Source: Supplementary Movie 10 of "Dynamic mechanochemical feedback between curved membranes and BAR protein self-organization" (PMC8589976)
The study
The authors make a cell-free fluorescent lipid bilayer on a stretchable silicone (PDMS) membrane, stretch it, then slowly release it so that excess lipid is pushed out as protrusions called buds or tubes. They then add Amphiphysin, a curved membrane-binding BAR protein, and film the bilayer by spinning disk confocal microscopy.

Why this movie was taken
It is one of a pair filmed at different Amphiphysin concentrations, cited for buds. The exact concentration is not available here; the companion movie used 0.5 µM. Left: lipid channel (rhodamine-labelled lipid). Right: protein channel (Amphiphysin labelled with Alexa Fluor 488). Both are shown in grey. The hexagon is the patterned area: fluid bilayer inside, lipid monolayer outside. Green (left) and magenta (right) boxes mark the region magnified in the lower-left insets. Focus was adjusted by hand, slightly above the bilayer. The printed clock runs from 601 s to 1196 s; its zero point is not stated. Scale bar 5 µm.

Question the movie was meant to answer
Does the shape of the membrane protrusions change over time in the presence of Amphiphysin, and if so when, how, and where is the protein signal relative to them?

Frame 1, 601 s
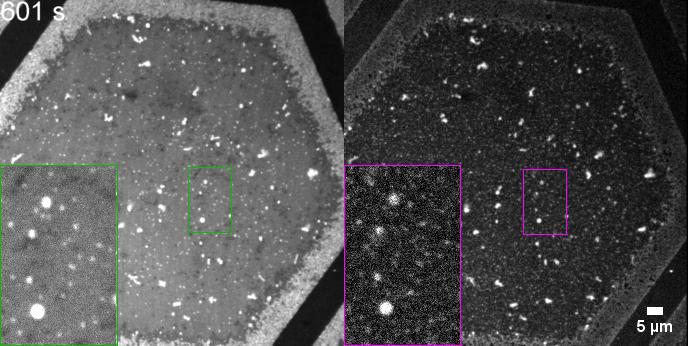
This is a fluid bilayer supported on stretchable PDMS inside a hexagonal pattern, bordered by a lipid monolayer that forms the brighter, ragged rim in the lipid channel. When stretch is released, the membrane area exceeds its support, and because lipid barely compresses, the excess is expelled as buds or tubes. Amphiphysin is a crescent-shaped N-BAR dimer that binds charged membrane through its concave face and inserts amphipathic helices. In other systems, it senses curvature when sparse and, when dense, assembles into scaffolds that pull membrane into narrow tubes. The experiment asks whether it does this to buds that mechanics has already made, with no cell or energy source involved.

At 601 s Amphiphysin is already enriched on the protrusions: in the magnified region, the brightest round lipid buds each have a matching protein spot, while the flat bilayer between them carries only weak signal. Fainter buds have protein near the noise. These buds still look compact, so binding has evidently not visibly elongated them. Elsewhere, larger protein-rich structures are already rod-like or irregular. They may be reshaped buds, neighbouring buds clustered together, or tubes formed on release; one frame cannot distinguish these. Nor can it date the binding, since the clock's zero is unstated.

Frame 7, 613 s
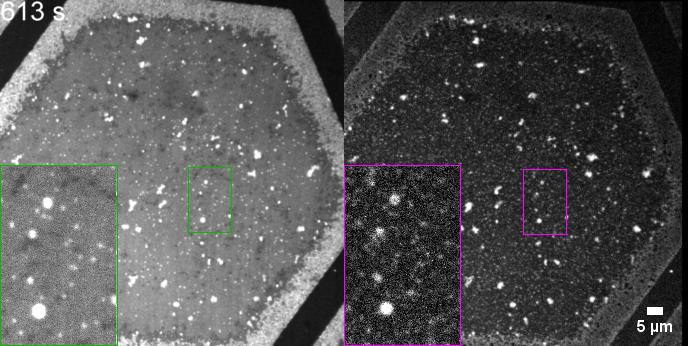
The larger Amphiphysin-rich protrusions are moving but not growing: over these 12 s they swing, bend and compact, then extend again, while staying at roughly the same sites. Near the right-hand monolayer border, one goes from a slanted rod to nearly upright to a compact blob, and its neighbours switch between lobed and rounded outlines within about 2 s. Such fast, reversible changes suggest floppy membrane still tethered to the bilayer and driven by thermal motion, with parts tilting in and out of the focal plane. A rigid, fixed cluster of buds would fit less well, although a flexible cluster of linked buds remains possible.

The small buds in the magnified region stay round and in place, and their protein signal shows no increase beyond the noise. Amphiphysin is therefore retained on these buds without visibly elongating them so far. Whether the larger structures were reshaped by the protein before filming remains open.

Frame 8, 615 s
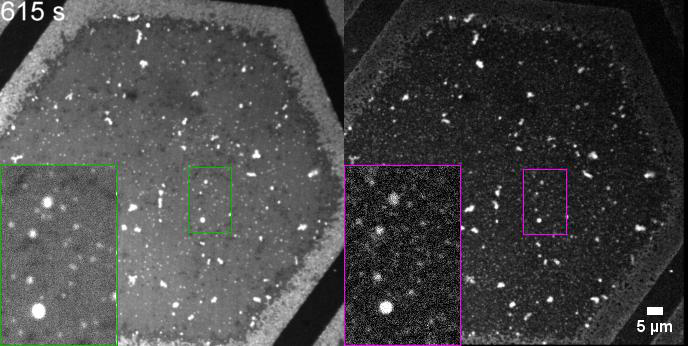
The larger protrusions keep flexing without any visible net growth, which supports floppy, tethered membrane. In these 2 s, two slanted rods left of the magnified region swing until they nearly line up end to end. This is reorientation, not one tube forming or breaking into beads, because both pieces and the small bud below them were already separate. Their Y-shaped neighbour draws into a compact wedge, while a short rod nearer the left monolayer border opens into a fork. The fork could be a branched tube, two tethered rods separating in projection, or linked buds rearranging; this resolution cannot decide.

Amphiphysin stays on these structures as they move, so their lipid and protein change position together. In the magnified region the round buds hold their places and shapes, with no protein gain beyond noise. Any protein-driven elongation of these buds is therefore either much slower than this thermal motion or has not begun.

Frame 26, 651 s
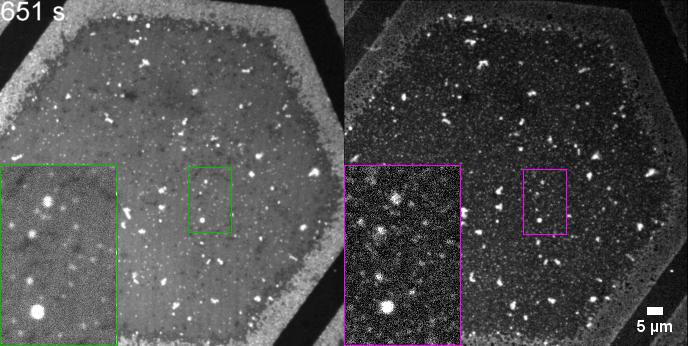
The Amphiphysin-bearing protrusions keep changing shape reversibly, with no net elongation over these 36 s. The two rods left of the magnified region leave their end-to-end alignment, swing apart, line up again near 645 s and end as two compact spots. Their alignment was therefore transient. The large lobed protrusion up and right of that region opens into a Y-shape for several frames, then appears as a compact spot. Because it repeatedly lengthens and shortens, this is probably tilting and folding of floppy, tethered membrane rather than membrane being lost. Two short rods just below the region barely move, so flexibility varies, perhaps with length or tethering.

Inside the region the buds stay round and in place. Protein in the monolayer rim and faint small spots looks slightly clearer at the end, but a small focus change could explain this, so it is not firm evidence of more binding. Amphiphysin thus remains enriched on buds without visible tubulation, perhaps because its coat is too sparse, or assembles too slowly, to overcome their shape.

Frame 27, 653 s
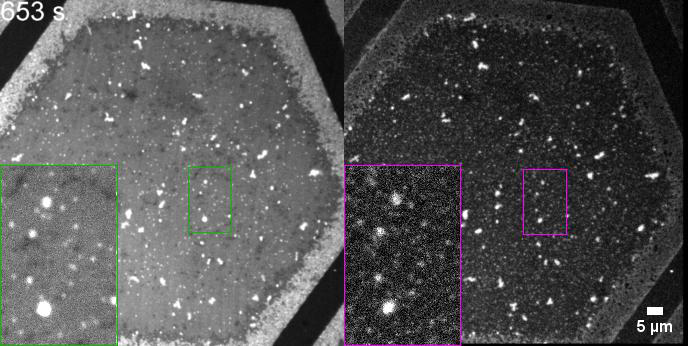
The protrusions that had just compacted lengthen again within 2 s, as expected if their membrane had folded or tilted rather than been lost. Left of the magnified region, the lower of the two compact spots becomes a slanted rod, and the lobed protrusion up and right of the region re-extends. Others go the opposite way: a slanted rod nearer the left monolayer border shortens to a blob. Farther down, a two-lobed protrusion now appears as one curved rod. Its lobes were probably parts of a single floppy tube, though touching neighbours could look the same.

Inside the region the buds stay round. The largest shifts sideways by under a micrometre in the lipid channel and less in the protein channel, probably wobbling on its tether between exposures. A lipid spot at the region's edge has probably moved in from just outside. Amphiphysin remains on the main buds, but faint protein spots look no clearer, giving no support for increased binding. Tubulation of the round buds is still not visible.

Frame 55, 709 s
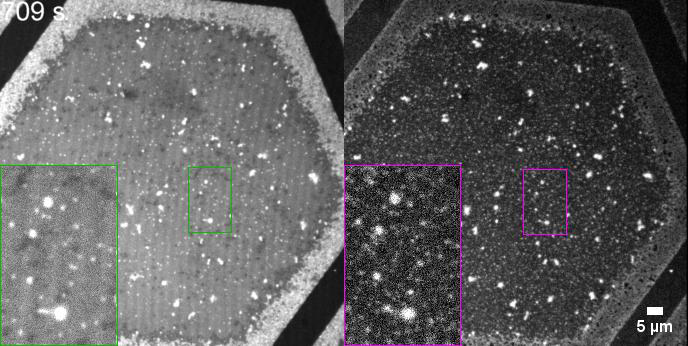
The first sign of a bud being remodelled into a tube appears: the largest bud in the magnified region now carries a thin membrane stalk. At 665 s its Amphiphysin already draws out into a short tail while its lipid shows only a small stub. The stub is clear in lipid at 671 s, the bud looks nearly compact again for most of 675-691 s, a lobed tail is visible at 699 s, and by 709 s a stalk about 2 µm long joins the round head to a point near where the bud sat before. The head is thus probably swinging on a lengthening neck anchored in the bilayer, and its sideways shift at 653 s may have been an early sign of this. A pre-existing upright neck tilting into focus remains possible.

Amphiphysin lies on the head and along part of the stalk, most clearly at 699 s. This fits a protein coat narrowing the membrane into a tube, probably drawing lipid from the head, though the frames show coincidence rather than cause. The other main buds stay round, so remodelling is not synchronous, and the larger protrusions simply keep flexing.

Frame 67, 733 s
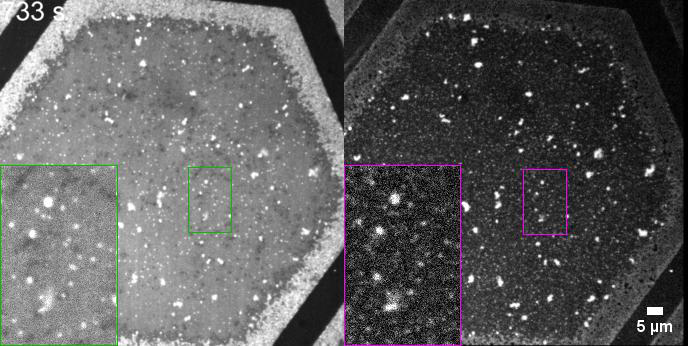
The largest bud in the magnified region now behaves as a head on a flexible membrane neck fixed at one point in the bilayer. Its round head swings around that point: beside it at 709-713 s, round to another side by 717 s, and on a new bearing with a curved stalk at 725 s. At 721 and 729 s only a diffuse haze remains, and at 733 s a faint curved smear. Because the head returned bright at 725 s, its membrane was not consumed or shed; it probably tilted up out of focus.

Amphiphysin marks the head when in focus and recurs as a spot at the stalk's anchored end, weak at 729 s. This fits preference for the narrow, curved neck, where a scaffold may be forming. The stalk stays roughly 2-3 µm long in projection, so tilting prevents a growth estimate. The other main buds remain round, so elongation is still confined to this bud here.

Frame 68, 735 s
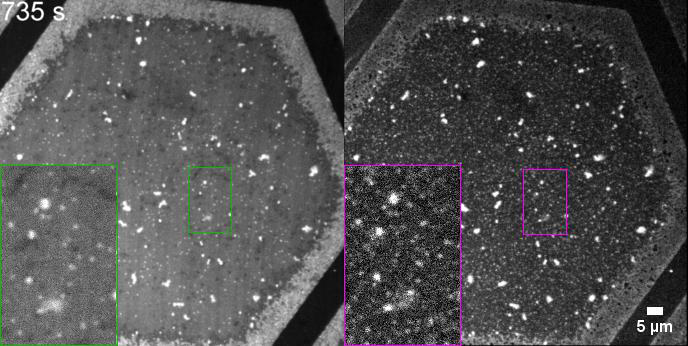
The stalked bud in the magnified region keeps swinging about its anchor. Its faint curved smear becomes a broad patch lying sideways, while Amphiphysin stays as a spot at the anchored end with a weaker haze reaching away from it. This persistence supports protein held at the neck while the flexible outer part moves, but the blur hides any change in length. The other main buds remain round and keep their protein.

The larger protrusions also rearrange without clear net growth: the two rods left of the region break their alignment again, one turning sideways and the other bending, and a blob nearer the left monolayer border stretches into a slanted rod.

The flat bilayer, monolayer rim and small buds all dim together in the lipid channel while the large protrusions stay bright, so this is probably refocusing higher, not lipid loss. The slightly clearer protein background is therefore not evidence of new binding.

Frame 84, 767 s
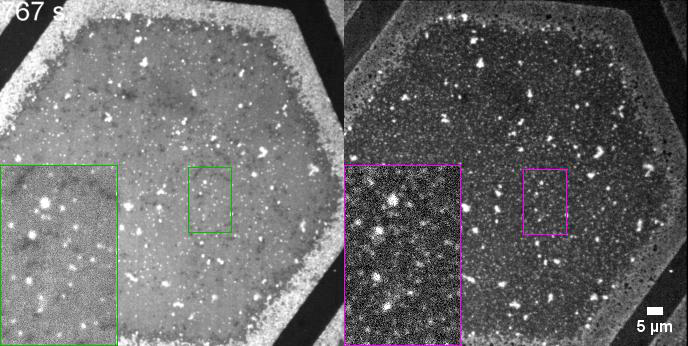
The stalked bud in the magnified region keeps its round head while its neck flexes, so Amphiphysin has not yet converted it wholly into a tube. The blurred patch at 735 s resolves by 741-745 s into a bright head on a curved stalk, supporting the earlier view that tilting, not lipid loss, hid it. At 745 s Amphiphysin traces both head and stalk; by 751 s the head has swung back beside the anchor, leaving two adjacent protein spots. The head is then lost from view: a faint smear at 757 s, little at 761 s and a short lipid smear at 767 s, while the protein spot stays at the anchor. The head has probably tilted out of focus again, but shedding or absorption into the stalk cannot be excluded until it returns.

The other main buds remain round, and the larger protrusions bend and refold without net growth. The brighter bilayer and rim at 767 s probably reflect lower focus, not added lipid.

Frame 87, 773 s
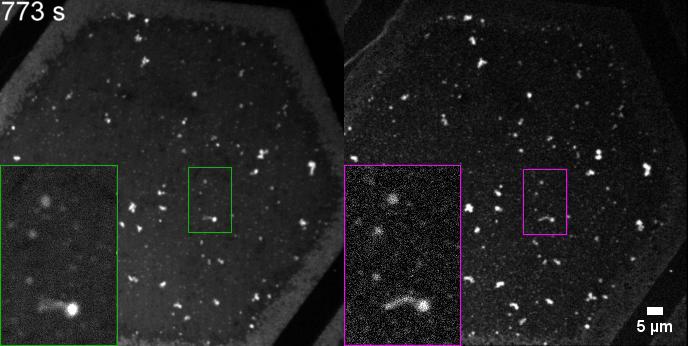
The stalked bud in the magnified region is now clearly a round head on a long, curved membrane tube. The head was lost from view at 767-769 s, blurred at 771 s and sharp again at 773 s, so it had not been shed or absorbed into the stalk, the possibilities left open earlier. The dimming bilayer and rim indicate that focus moved upward, consistent with a head standing above the bilayer.

The tube's far end still meets the anchor, and head and stalk now span about 4 µm in projection, against 2-3 µm before. The neck has either lengthened or now lies flatter in focus.

Amphiphysin lines the whole tube. Relative to lipid, it is stronger on the stalk than on the head, whose lipid is much brighter. This favours a protein coat on the narrow neck, probably drawing membrane from the head, although the head's survival shows that conversion is incomplete. The other main buds stay round, dimmed by the refocusing.

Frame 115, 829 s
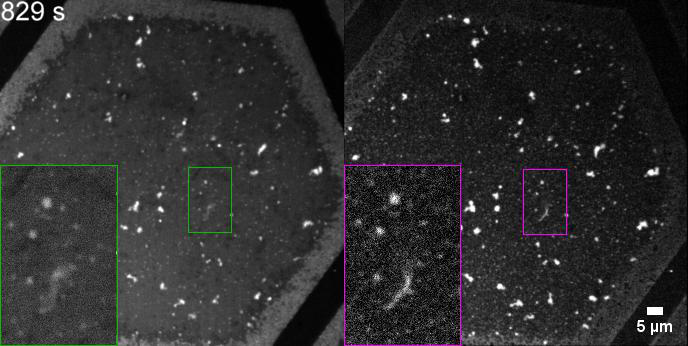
The stalked bud in the magnified region keeps lengthening into an Amphiphysin-lined tube while its lipid-rich head persists. The stalk stays anchored as it swings and bends sharply, so it remains flexible despite its protein. From anchor to head, the structure measures about 5 µm at 791 s, about 6 µm at 801-811 s and about 7 µm at 819-825 s. Tilting can only shorten these values, so the trend favours real lengthening.

The head weakens at 801-803, 809-811 and 819 s but returns sharp and bright at 805-807, 813-815 and 821-825 s, so those losses are probably changes in its height relative to focus, not drained membrane. Comparing only its sharpest views, the head's lipid falls by perhaps a tenth between 777 and 825 s. If it feeds the tube, it has given up little so far; lipid from the surrounding bilayer is another possible source. At 829 s only a curved tube is clear, with Amphiphysin along it and blurred lipid. Because the head was bright 4 s earlier, it has probably tilted out of focus rather than been converted.

The neighbouring buds remain round and protein-bearing, while larger protrusions keep refolding without clear net growth.

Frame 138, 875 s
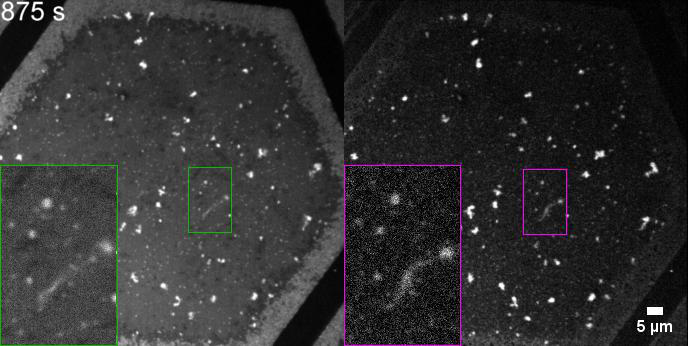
The stalked bud in the magnified region keeps lengthening but is not yet fully converted into a tube: its head, blurred at 833 s, comes back into focus at the tip at 845 s, is bright at 847-849 s, and is still there at 875 s. The disappearance at 829 s was therefore loss of focus, not conversion. From anchor to head, the structure now spans about 9 µm at 845 s, 9.5 µm at 849 s and about 10 µm at 875 s, exceeding the 7 µm of 825 s. Because tilting can only shorten the projected length, this strengthens the case for real growth.

Even in its sharpest views here, at 847-849 s, the head carries roughly a quarter less lipid than at 777-791 s, which fits membrane draining into the tube. It is blurred at 875 s, so that frame cannot be compared.

Amphiphysin coats the tube as it bends into a hook at 859 s and straightens by 867 s, so any scaffold remains flexible. At 875 s, the tube's lipid and protein paths differ, probably because it moved between exposures. Protein signal also dims on neighbouring buds and background, arguing against selective unbinding. Those buds stay round, and the larger protrusions only refold.

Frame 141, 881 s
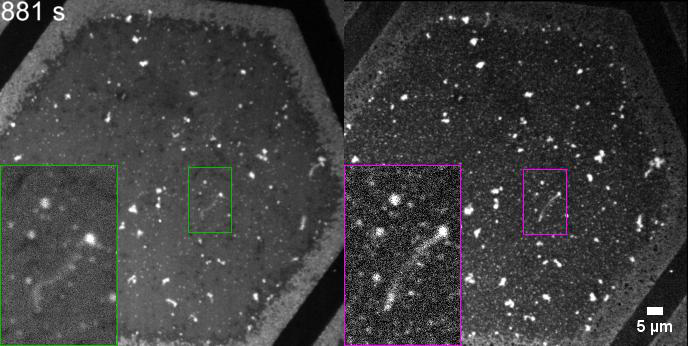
The long tube in the magnified region still carries a lipid-rich head, and over these 6 s it bends rather than clearly growing. It kinks at 877 s, arches over with its head hanging at 879 s, then opens into a shallow curve by 881 s, pivoting on the same anchor. Its curved path at 879-881 s is roughly 11 µm, against about 10 µm at 875 s, a gain too small to separate from bending. The head is sharp and bright again from 877 s, so its weak signal at 875 s was loss of focus. Yet even in focus it carries roughly a third less lipid than at 777-791 s, while the neighbouring round bud shows no such loss. This supports slow drainage of the head into the tube rather than bleaching.

Amphiphysin stays along the tube through each bend, suggesting a coat that is flexible or discontinuous. The head stands out much less against the stalk in protein than in lipid, consistent with preference for the narrower membrane.

Protein spots, flat bilayer and monolayer rim brighten together by 881 s, as does the bilayer lipid, so refocusing is likelier than new binding. Neighbouring buds remain round. Near the right border, a larger protrusion shows a curved tail, probably unfolding.

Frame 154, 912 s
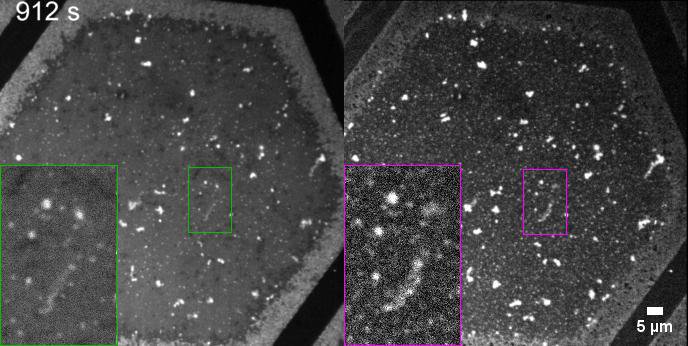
The stalked bud in the magnified region is still a head on a flexible tube, and the tube has probably lengthened slightly. It bends into a step at 889 s and a gentle wave at 893 s, when its path measures about 12 µm, against roughly 11 µm at 881 s. From anchor to head, it still spans about 12 µm in a straight line at 904 and 912 s, although part of it is then out of view and must arch, so its true length is greater.

Amphiphysin runs almost continuously from anchor to head at 893 s, so nearly the whole neck can bind it. The head persists but is shrinking: its lipid is a little over half of its 777-791 s level at 893-899 s and clearly less by 904 s, as expected if it feeds the tube. By 904-912 s the tube's outer part is faint in both channels, leaving an apparent gap below the head. That stretch has probably arched out of focus, although scission cannot be excluded. At 912 s the head's protein is diffuse while its lipid is sharper, suggesting movement between exposures rather than unbinding.

Neighbouring buds stay round and protein-bearing. The larger protrusion near the right border unfolds into a tailed rod, without clear net growth.

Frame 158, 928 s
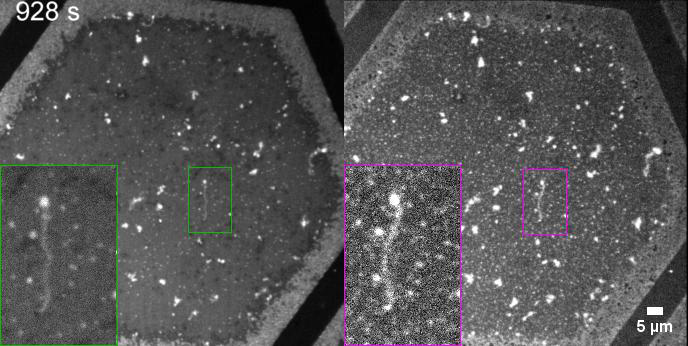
The stalked bud in the magnified region is still one continuous tube with a head, so the gap at 912 s was an out-of-focus arch, not scission. The tube folds into a hook at 916 s. At 920 s, as focus rises and the flat bilayer dims, lipid and Amphiphysin can be followed unbroken from anchor to head over about 14 µm, clearly more than the 12 µm path of 893 s, so growth continues. The head at its tip is now much smaller, with well under half of its 777-791 s lipid, which fits membrane passing from head to tube.

The head then swings beside the stationary round bud at 924 s, and by 928 s the tube ends at that bud's position. The head has probably overlapped the bud; fusion is not shown.

Thin, protein-bearing curved tails now show on other protrusions, left of the region, near the right border and at the upper rim. Tubulation may therefore no longer be confined to one bud, although existing tubes unfolding into focus could look the same.

The protein background nearly doubles by 928 s although the flat bilayer's lipid is no brighter than around 900 s, so focus does not explain it. It rises over the uncoated gap outside the hexagon too, while small buds gain little above it. More protein in solution or a changed exposure is therefore likelier than new binding on the buds.

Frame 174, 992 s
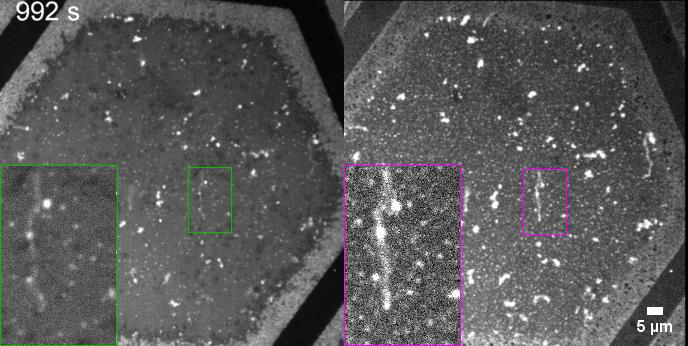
The stalked bud in the magnified region goes on becoming a longer, Amphiphysin-lined tube. At 932 s its path from anchor to tip measures about 15 µm, with the small lipid-rich head now beyond the stationary round bud. At 948 s the zigzag tube, bridging a stretch that is out of focus, measures 15-16 µm, and at 952 s its protein follows an arc of about 17 µm to the region's edge. By 992 s it runs nearly straight from its anchor past the top of the region, at least 16 µm. The folding at 960 s and near-disappearance at 972 s are reversible bending.

At 948 s the head lies well clear of the round bud, which keeps its place, so their earlier contact was overlap, not fusion. The head is still compact and lipid-rich then, but holds well under half of the lipid it had at 777-791 s. At 992 s the tip is outside the region, and no head is evident.

Elsewhere, the tail near the right monolayer border now spans about 14 µm in protein, and thin curved or straight structures appear near the left border, left of the region and lower in the bilayer. This strengthens the case that tubulation is spreading among the larger protrusions, although unfolding contributes. Most small round buds remain unchanged, so the response is strongly uneven, perhaps reflecting how much membrane or protein each holds.

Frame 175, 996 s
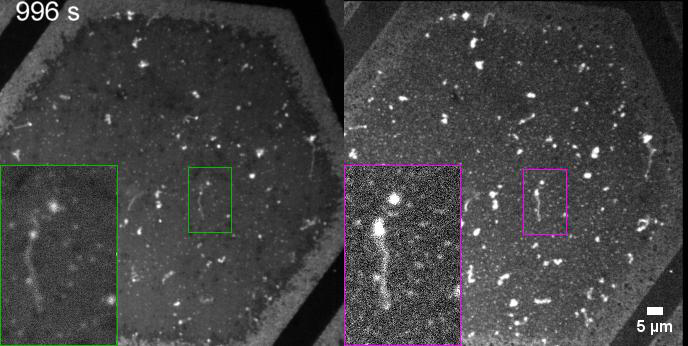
The tubes mainly bend and come into focus over these 4 s rather than measurably grow. As the flat bilayer, monolayer rim and small buds dim together, thin lipid tubes become clearer, so focus has probably moved up to membrane standing above the bilayer.

Near the right monolayer border, a lipid thread about 11 µm long now hangs from a bright protrusion, in line with the Amphiphysin-bearing tail. The tail is therefore a real membrane tube, not just a line of protein. Curved tubes left of the magnified region and at the upper rim also show in both channels, which supports tubulation at several sites but does not date it.

Inside the region, about 9-10 µm of tube still carries Amphiphysin and its lower end holds its place, while the outer part that passed beyond the region is no longer visible. It has probably folded or tilted away, since earlier losses reversed; scission cannot be excluded. The brighter protein spot at the upper end could be folded tube or an overlapping bud.

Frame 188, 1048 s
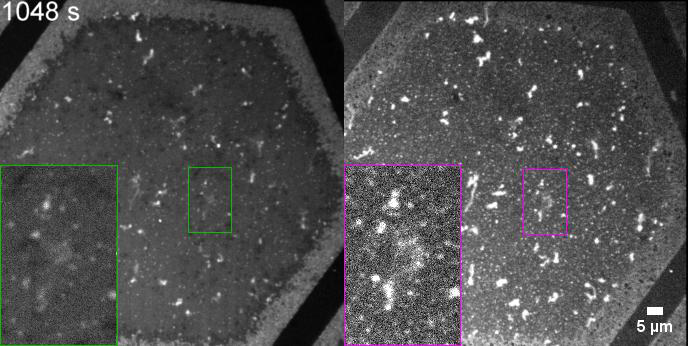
The remodelled protrusion in the magnified region is still one continuous tube, so its missing outer part at 996 s had bent out of focus rather than been cut off. Amphiphysin follows a zigzag of about 14 µm from the anchor to the uppermost bud at 1020 s and a nearly straight line of about 15 µm at 1032 s, when the lipid can be followed round a terminal hook for about 17-18 µm. That hardly exceeds the 17 µm of 952 s, so further growth is not established. By 1040 s the tube folds into a blurred end, and at 1048 s a diffuse haze above a protein-bearing stub remains, probably a raised loop.

The round buds stay at their sites as the tube sweeps past, so the bright spot at its upper end at 996 s was at least partly an overlapping bud. The lipid hook beyond the upper bud at 1032 s shows no obvious bright head, which would fit a head mostly drawn into the tube, though it may be hidden.

With the tube folded well below it at 1040-1048 s, the uppermost bud is no longer round but slightly oblong or lobed, most clearly in protein. It may be starting to elongate.

Tubes left of the region, near the right border and at the upper rim persist as they flex, while most small buds elsewhere remain round, so remodelling stays selective.

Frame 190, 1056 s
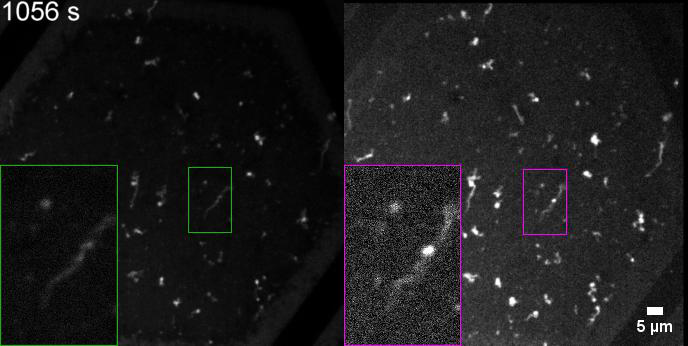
The remodelled protrusion in the magnified region has unfolded again, confirming that the haze at 1048 s was a raised loop of intact tube. At 1052 s Amphiphysin follows an S-curve from the anchor toward the region's edge, and by 1056 s the tube is nearly straight. About 12-14 µm is in view, with the end near the anchor fading, so this is bending rather than measurable growth or shortening.

The bilayer, rim and small buds nearly vanish by 1056 s as focus rises, whereas the tube stays visible in both channels, so much of it stands above the bilayer. Amphiphysin lines it, with a compact bright spot midway that has only a slight lipid counterpart. This could be a local protein cluster, a folded segment, or something passing over it; one frame cannot decide.

Tubes near the right border, left of the region and at the upper rim also remain visible at this focus. The uppermost bud is still oblong at 1052 s but looks compact at 1056 s, so any elongation of it is small and flexible; its neighbours' fading is not evidence of loss.

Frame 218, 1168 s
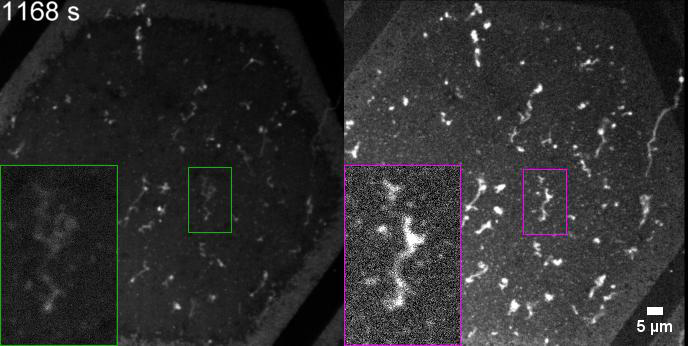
Remodelling into tubes now involves much of the hexagon. By 1168 s, thin curved structures carry Amphiphysin above the magnified region, left of it, below it and at the upper rim, many with matching lipid. Protrusions longer than about 3 µm now number about 20 in protein, against about 7 around 900 s, and the lipid count rises similarly. The flat bilayer is visible too, so a higher focus alone does not explain them. The thread near the right border reaches roughly 27 µm at 1132 s and over 30 µm by 1168 s, against about 19 µm at 1056 s, and now reaches across the monolayer rim to the uncoated gap. This probably means growth, although its upper end may overlap another protrusion.

In the magnified region the tube straightens, forms a T by 1112-1132 s, shows several arms at 1148 s and ends as a knot with looped lipid. Folding, entanglement or branching could all produce this. No bright lipid head is evident, which fits its membrane having largely entered the tube. The compact protein spot at 1056 s was transient, so not a fixed cluster.

The uppermost bud, only slightly oblong at 1040-1052 s, is now plainly elongated: a rod about 2 µm long at 1132 s, often near 3 µm after that, and forked by 1168 s. This is probably a delayed response of the same kind, though overlapping tube contributes in some frames.

